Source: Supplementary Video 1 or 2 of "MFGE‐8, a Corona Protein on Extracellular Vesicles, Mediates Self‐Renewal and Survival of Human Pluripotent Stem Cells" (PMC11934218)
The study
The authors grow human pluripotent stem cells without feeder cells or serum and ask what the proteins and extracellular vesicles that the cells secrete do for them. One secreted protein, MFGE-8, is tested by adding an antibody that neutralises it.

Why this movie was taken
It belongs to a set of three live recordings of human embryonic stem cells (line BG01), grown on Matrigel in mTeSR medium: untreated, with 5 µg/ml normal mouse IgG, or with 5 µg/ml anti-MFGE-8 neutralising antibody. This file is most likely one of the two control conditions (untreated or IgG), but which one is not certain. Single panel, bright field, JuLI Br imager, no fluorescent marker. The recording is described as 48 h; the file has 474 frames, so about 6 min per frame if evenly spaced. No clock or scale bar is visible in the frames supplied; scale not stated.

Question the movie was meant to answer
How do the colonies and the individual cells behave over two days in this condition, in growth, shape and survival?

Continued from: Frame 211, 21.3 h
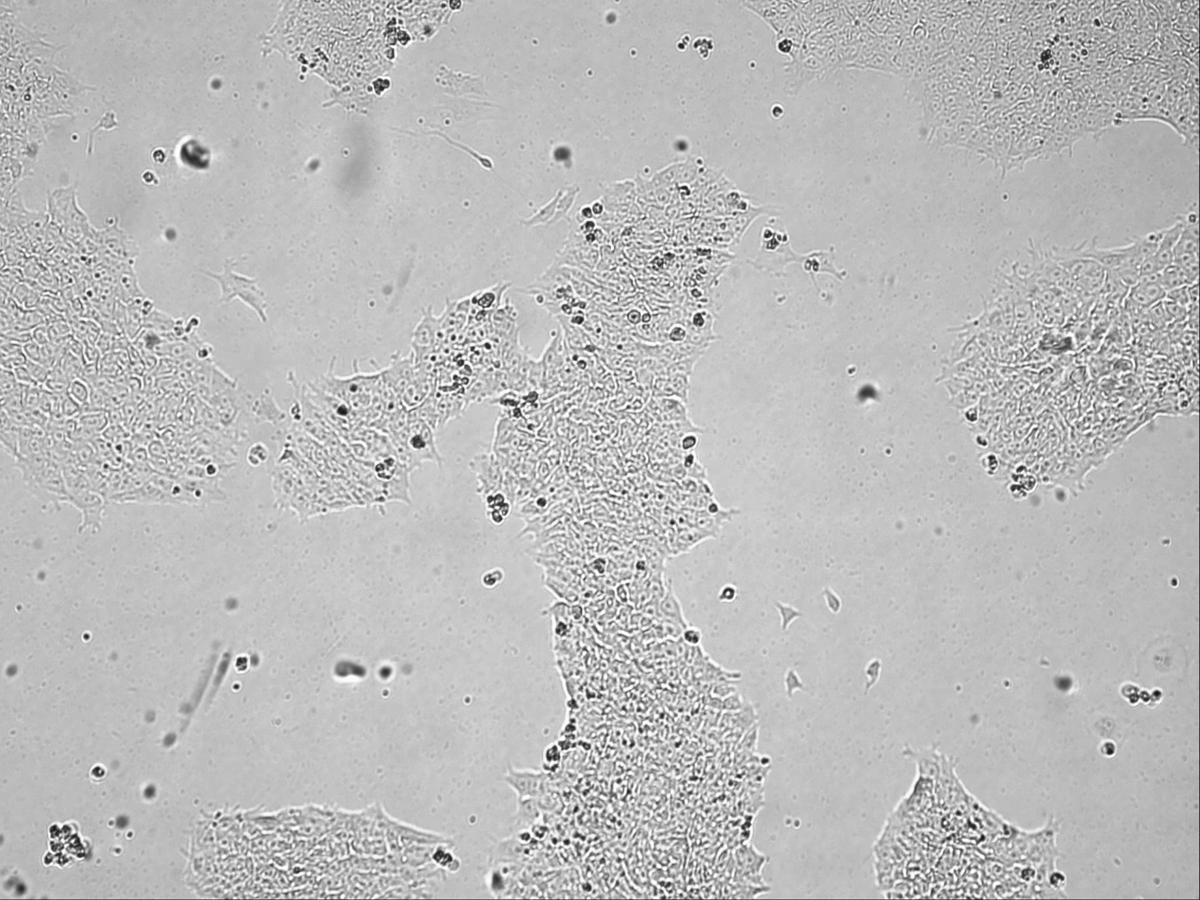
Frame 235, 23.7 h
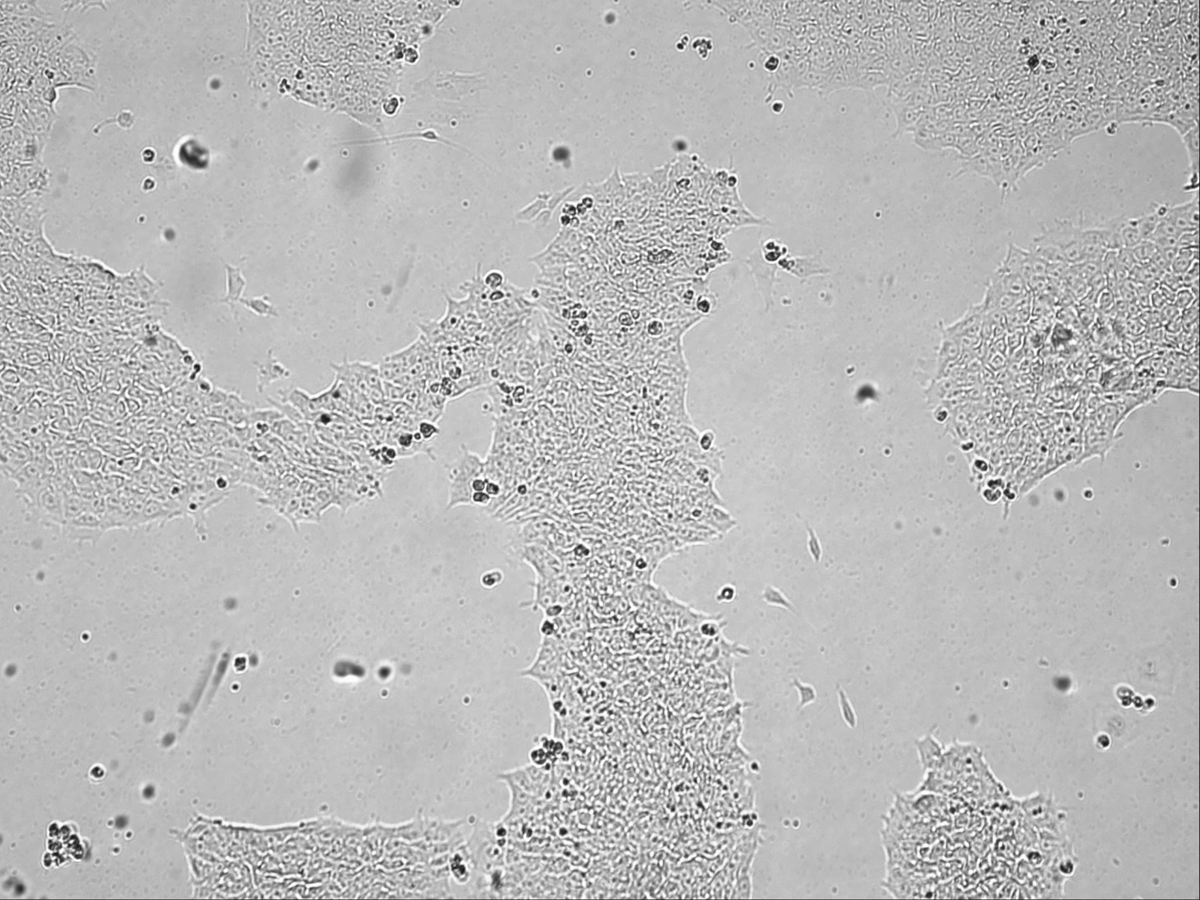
The arm now links the left colony to the central sheet, so three once-separate groups form one continuous epithelium. The left colony and the arm's tip touch by about 21.9 h, and the contact broadens into a sheet by 23.7 h, confirming the junction I left unproven. At the arm's other end, cells bridge the mouth of the notch by 23.1 h and almost fill the enclosed gap by 23.7 h, probably by lamellipodial spreading and new cadherin contacts. The narrowing at 21.3 h was therefore reversible and did not lead to separation.

Fusion sorts the two daughters of the tip cell. The round one stays beside the arm until 23.1 h and is lost from view as the seam closes, whereas the spread one slips out of the seam onto bare matrix. Above it, two loosely linked cells that have been together since about 19 h remain a pair, one of them briefly compact at 23.1 h. The four other daughters all remain spread and crawling, supporting short-term survival without colony contact.

Dark bodies line up along the arm's underside rather than disappearing, which favours displacement by moving cells over clearance.

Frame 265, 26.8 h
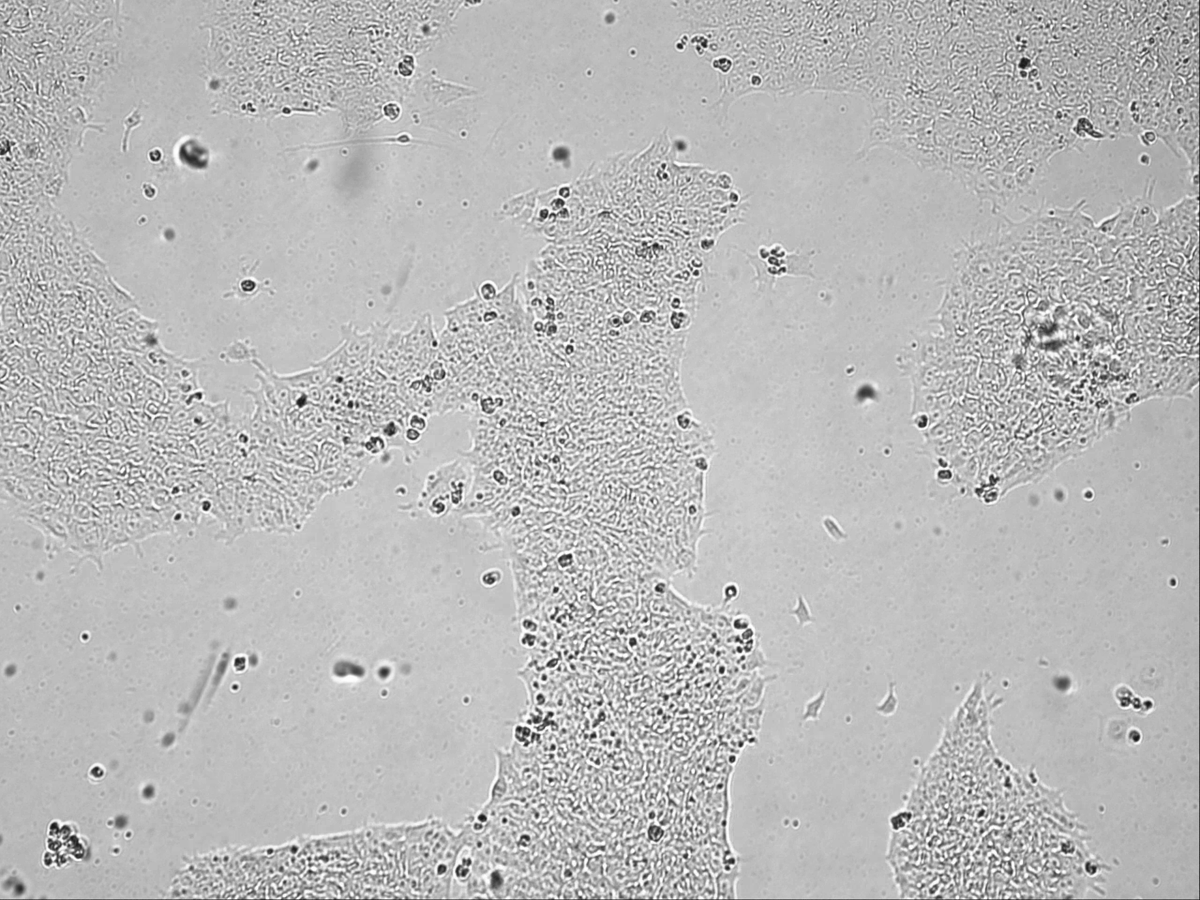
The colonies now spread over bare matrix at many free margins, and cover rises from about 49% to 54% of the field. The left, upper-left, right and lower-right colonies all push edges outward, the last as a pointed projection. Proliferation, flattening and migration could each contribute. Fusion goes on too: the lower-left colony joins the foot of the central sheet from about 24.4 h, leaving only a small hole around trapped dark bodies. The central sheet's flank spike retracts, its underside edge straightens, and the opposite notch narrows to a cleft, probably through contractile tension and cell flow. Spindle cells beside its arm-side corner attach to the edge but remain distinct, and the right colony nearly meets its upper neighbour.

The underside dark clump sits on spread cells that protrude from the sheet, so living cells carry it.

All four daughters survive; one touches a spike of the sheet at 25.0 h and is free again by 25.6 h. In the pair by the arm, one cell condenses by 25.6 h into a dark round body that stays stuck to its stellate partner, probably a death. Bead-like bodies gather near the right colony's raised clump, which itself came in from its rim.

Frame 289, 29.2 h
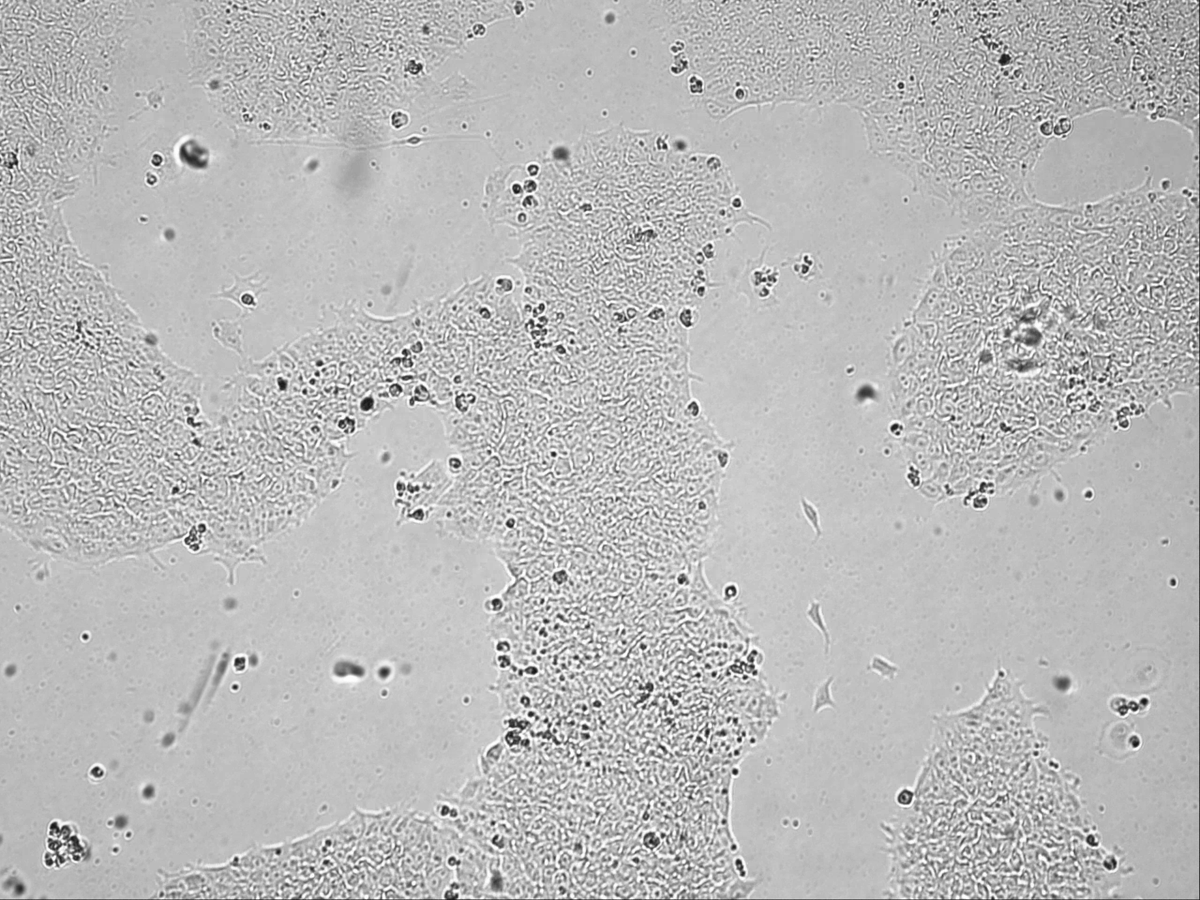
The right colony has now fused with its upper neighbour: they are joined by about 27.4 h, and the contact then thickens into a broad sheet that partly encloses a smooth-edged pocket of bare matrix. The hole at the foot of the central sheet seals as the lower-left colony's junction matures. The central sheet widens at its waist on both sides, and the cleft there opens into a shallow angle. Cell flow relaxing the old fusion scar is likely; proliferation may contribute.

Dead cells are handled mechanically. The spindle cell that shrank at about 1.8 h has lain on one spot ever since; the sheet's edge reaches its remnant at 27.4 h and from 28.0 h carries it along. That suggests the corpse binds to the cells, whether or not through MFGE-8. The underside cells stay a distinct flap beside the sheet, their dark bodies now spread over them. Off the sheet's upper corner, the two body-laden cells that had come together at about 22 h part again by 28.6 h, each with its share of bodies.

The dark body by the arm persists on its stellate partner without shrinking away, which supports death of one cell and gives no sign of uptake. All four daughters still survive.

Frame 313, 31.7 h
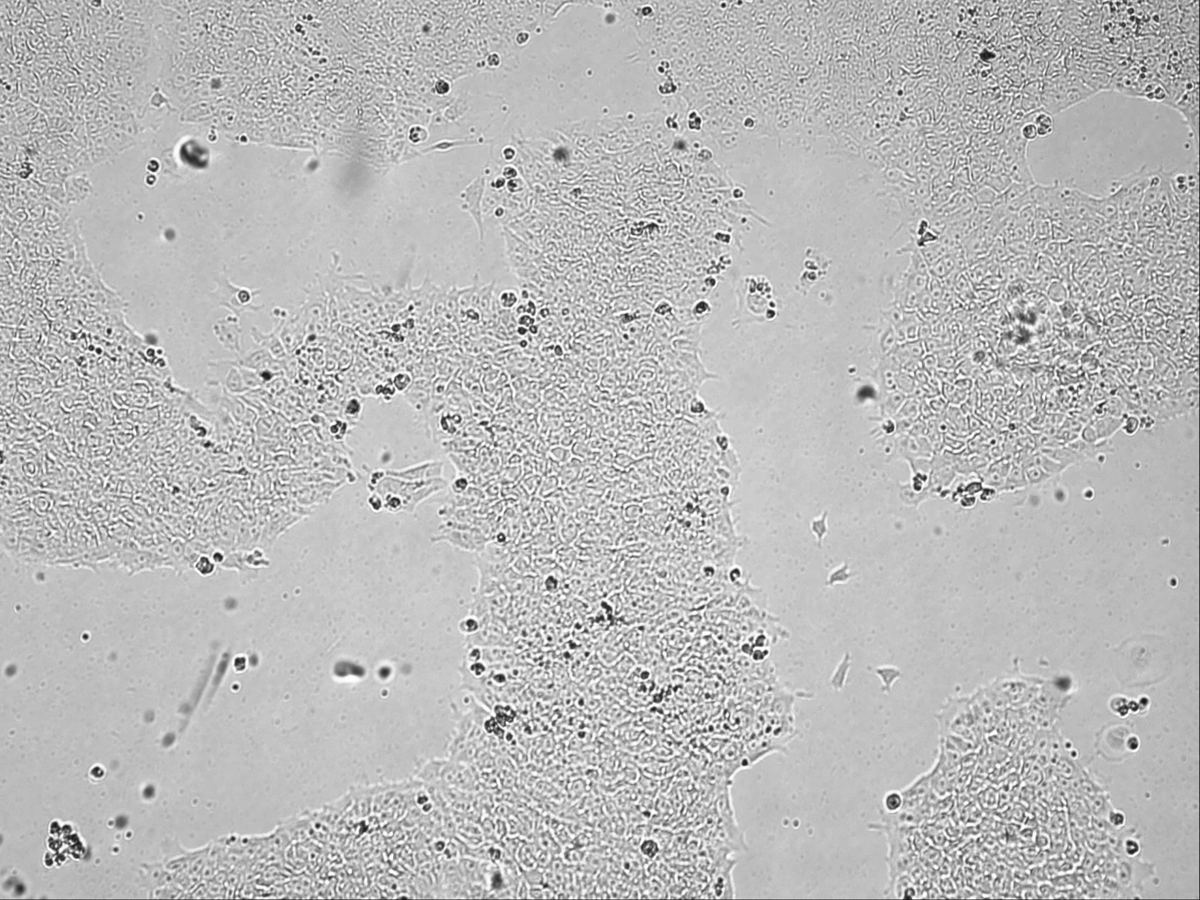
The epithelium is now closing several of its remaining gaps, and cover rises from about 60% to 68% of the field. The left and upper-left colonies reach each other along their facing margins, leaving only a faint seam at 31.7 h. The upper-right colony's lower edge spreads toward the top of the central sheet until they meet or nearly meet; a stable junction there is unproven. Free margins advance too: the lower central sheet widens over its old cleft, and the lower-right colony's pointed tip broadens into a rounded front. Division, flattening and migration probably all feed this. The smooth-edged pocket beside the right colony keeps its size, so enclosure alone does not ensure rapid filling.

Inside the dense lower part of the central sheet, a branched dark focus appears abruptly by 31.1 h, probably a cell dying among its neighbours, with smaller stringy foci there since about 27 h.

The underside cells are nearly separate by 30.4 h, then stretch between sheet and left colony, still carrying dark bodies. The four daughters survive about 11 h after division, crawling without rejoining a colony or dividing again, although most daughters of isolated normal human stem cells elsewhere die early, at a median of 8 h [PMC4110749].

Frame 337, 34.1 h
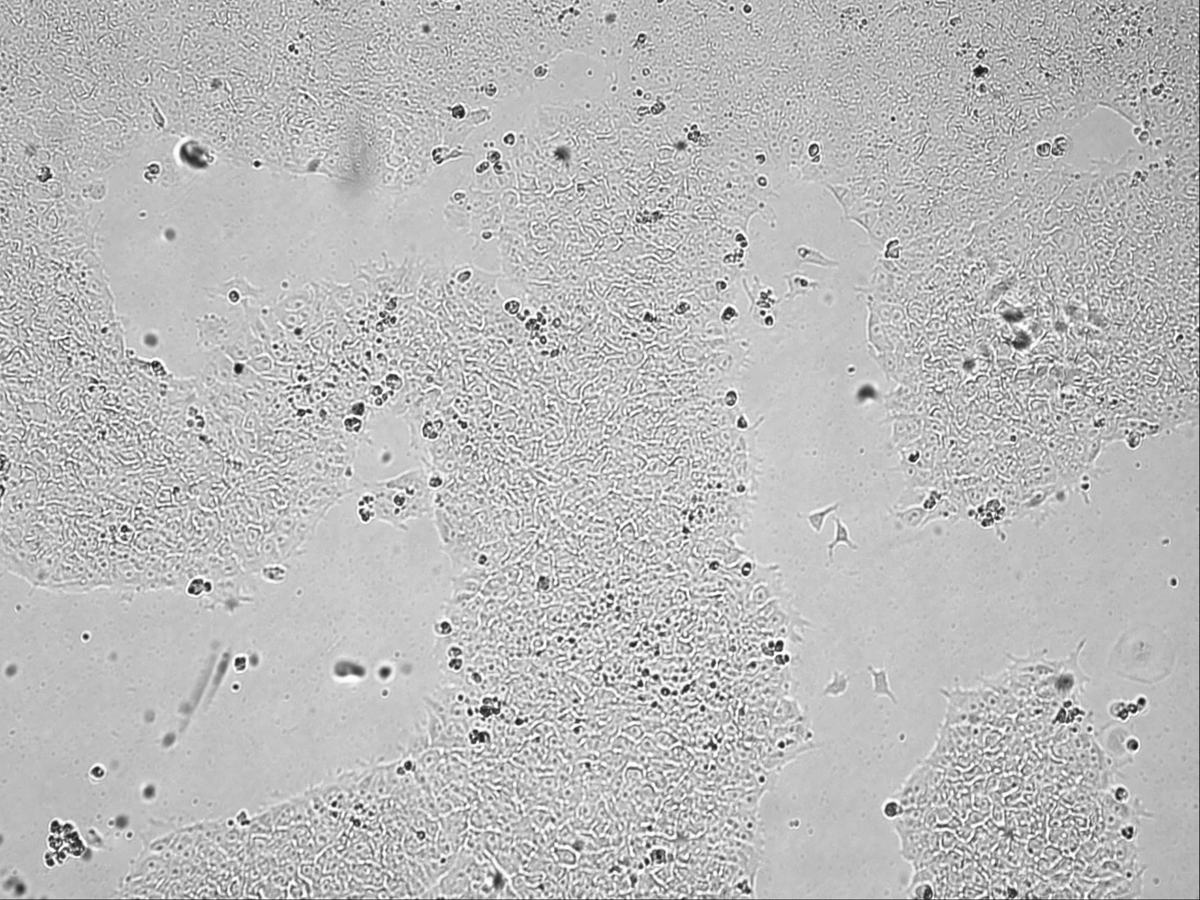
The epithelium is approaching confluence in its upper half, where contacts between colonies are becoming stable junctions, and cover reaches about 76% of the field. The upper-right colony and the top of the central sheet now share a broad continuous sheet, confirming the join I left unproven, and the upper colonies have closed around the gap above it, leaving a small pocket. The seam between the left and upper-left colonies is no longer distinct.

The smooth-edged pocket beside the right colony, which had held its size until about 32 h, has now shrunk to roughly a fifth. Advancing edges, possibly helped by a contractile rim, could explain this delayed closure.

The branched focus in the lower central sheet breaks into small round bodies by 33.5 h, as a fragmenting apoptotic cell would. The central sheet widens on both flanks; division, flattening and migration remain inseparable. The underside cells persist as a compact group against the sheet, still carrying dark bodies. The four daughters survive about 14 h after division. Within each pair they touch at about 33 h and stay or drift apart outside the colonies, so contact among them still yields no durable epithelium.

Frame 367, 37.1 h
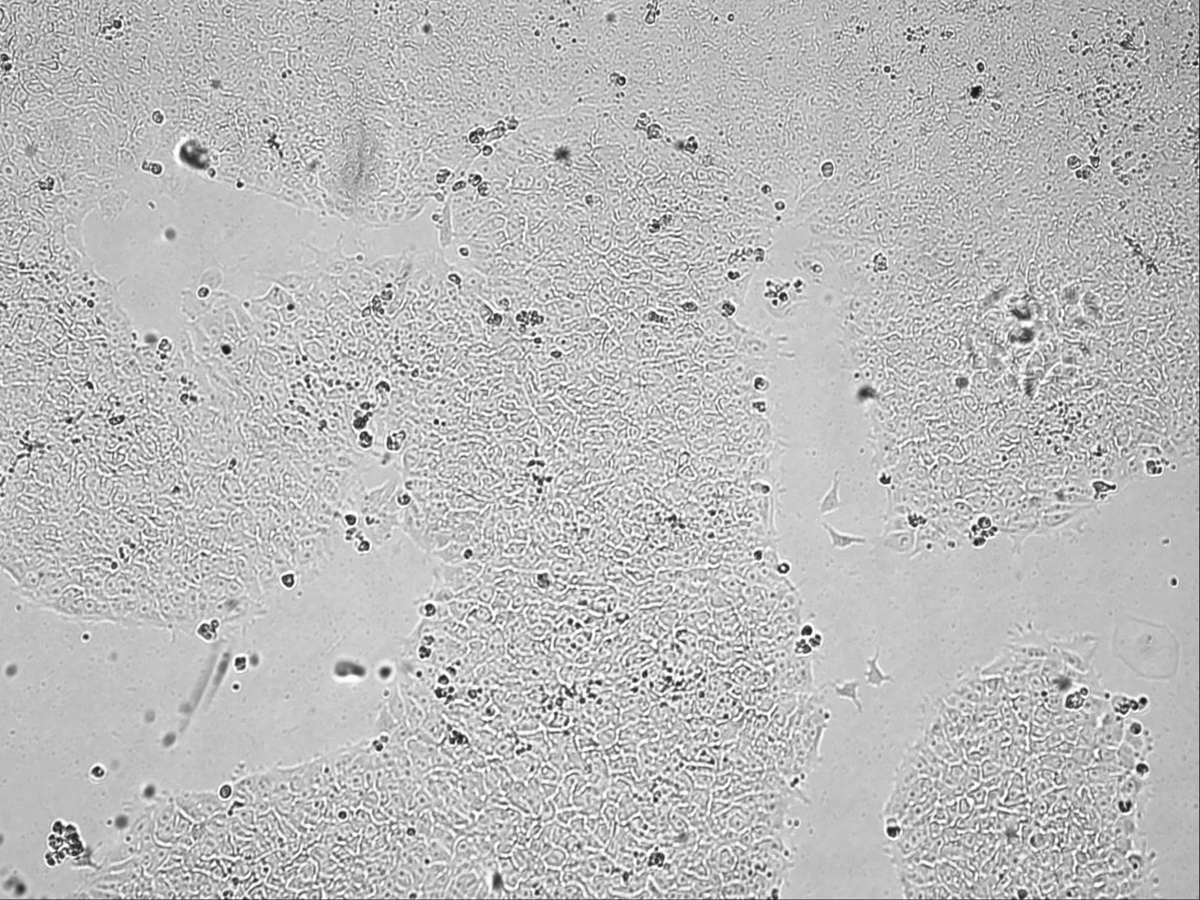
The epithelium is now sealing its enclosed gaps, bringing cover to about 85% of the field. The small pocket at the top closes by about 35.3 h, and the smooth-edged pocket beside the right colony dwindles to a speck at 35.9 h and is gone by 36.5 h. Crawling edges, perhaps with a contractile rim, probably finish both. The left colony and the central sheet close around the underside cells, which now look largely incorporated, although their dark bodies remain at the margin. Facing edges also narrow the corridor between the central and right sheets and the gap above the arm.

Branched dark patches like the one at 31 h now appear in several sheets, in the upper-left and left colonies from about 35 h and in the central and upper-right sheets, and some change shape or place within one or two images. They may be fragments of extruded dying cells gathering in grooves, or local buckling as crowding rises; bright field cannot decide.

All four daughters survive about 17 h after division. Both pairs still crawl outside the colonies, though advancing edges are nearing them.

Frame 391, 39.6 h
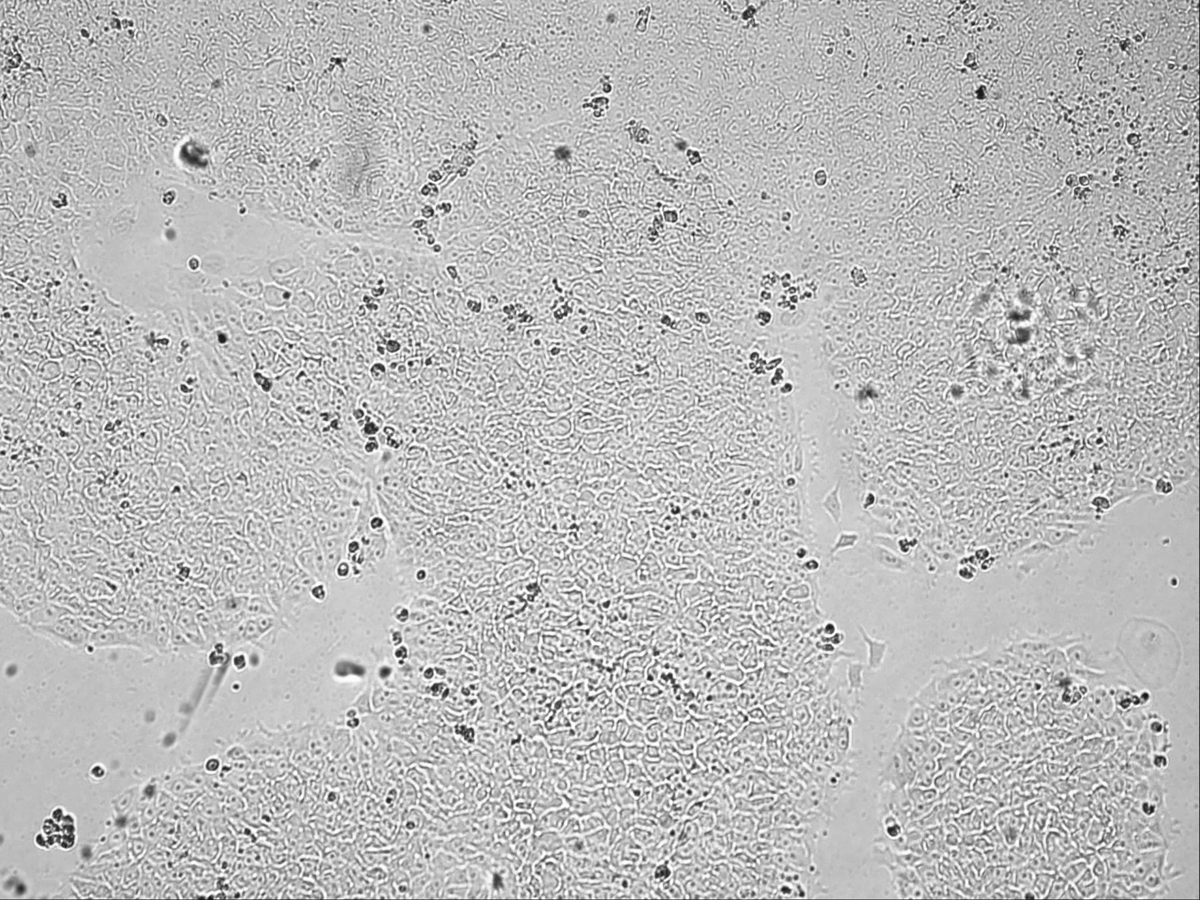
The epithelium is closing in from its remaining free margins. The gap above the arm loses its tapered end between about 38.0 and 39.6 h as the upper-left colony's edge meets the arm and central sheet, leaving a faint seam. The corridor between the central and right sheets zips shut at its top and narrows below. Crawling edges and new cadherin junctions probably drive both; crowding from proliferation may add pressure.

Inside the central sheet, one branched dark patch breaks into small bodies and largely fades by 39.6 h. Another appears by 38.4 h and becomes a cluster of rounded bodies by 39.2 h. That favors dying, fragmenting cells over the buckling I also considered. Fading could mean dispersal or uptake by neighbours; uptake is not resolved. Larger bodies still line former colony boundaries.

All four daughters survive about 19 h after division. The central sheet now nearly reaches the lower pair, while the upper pair sits in the corridor; incorporation is unproven.

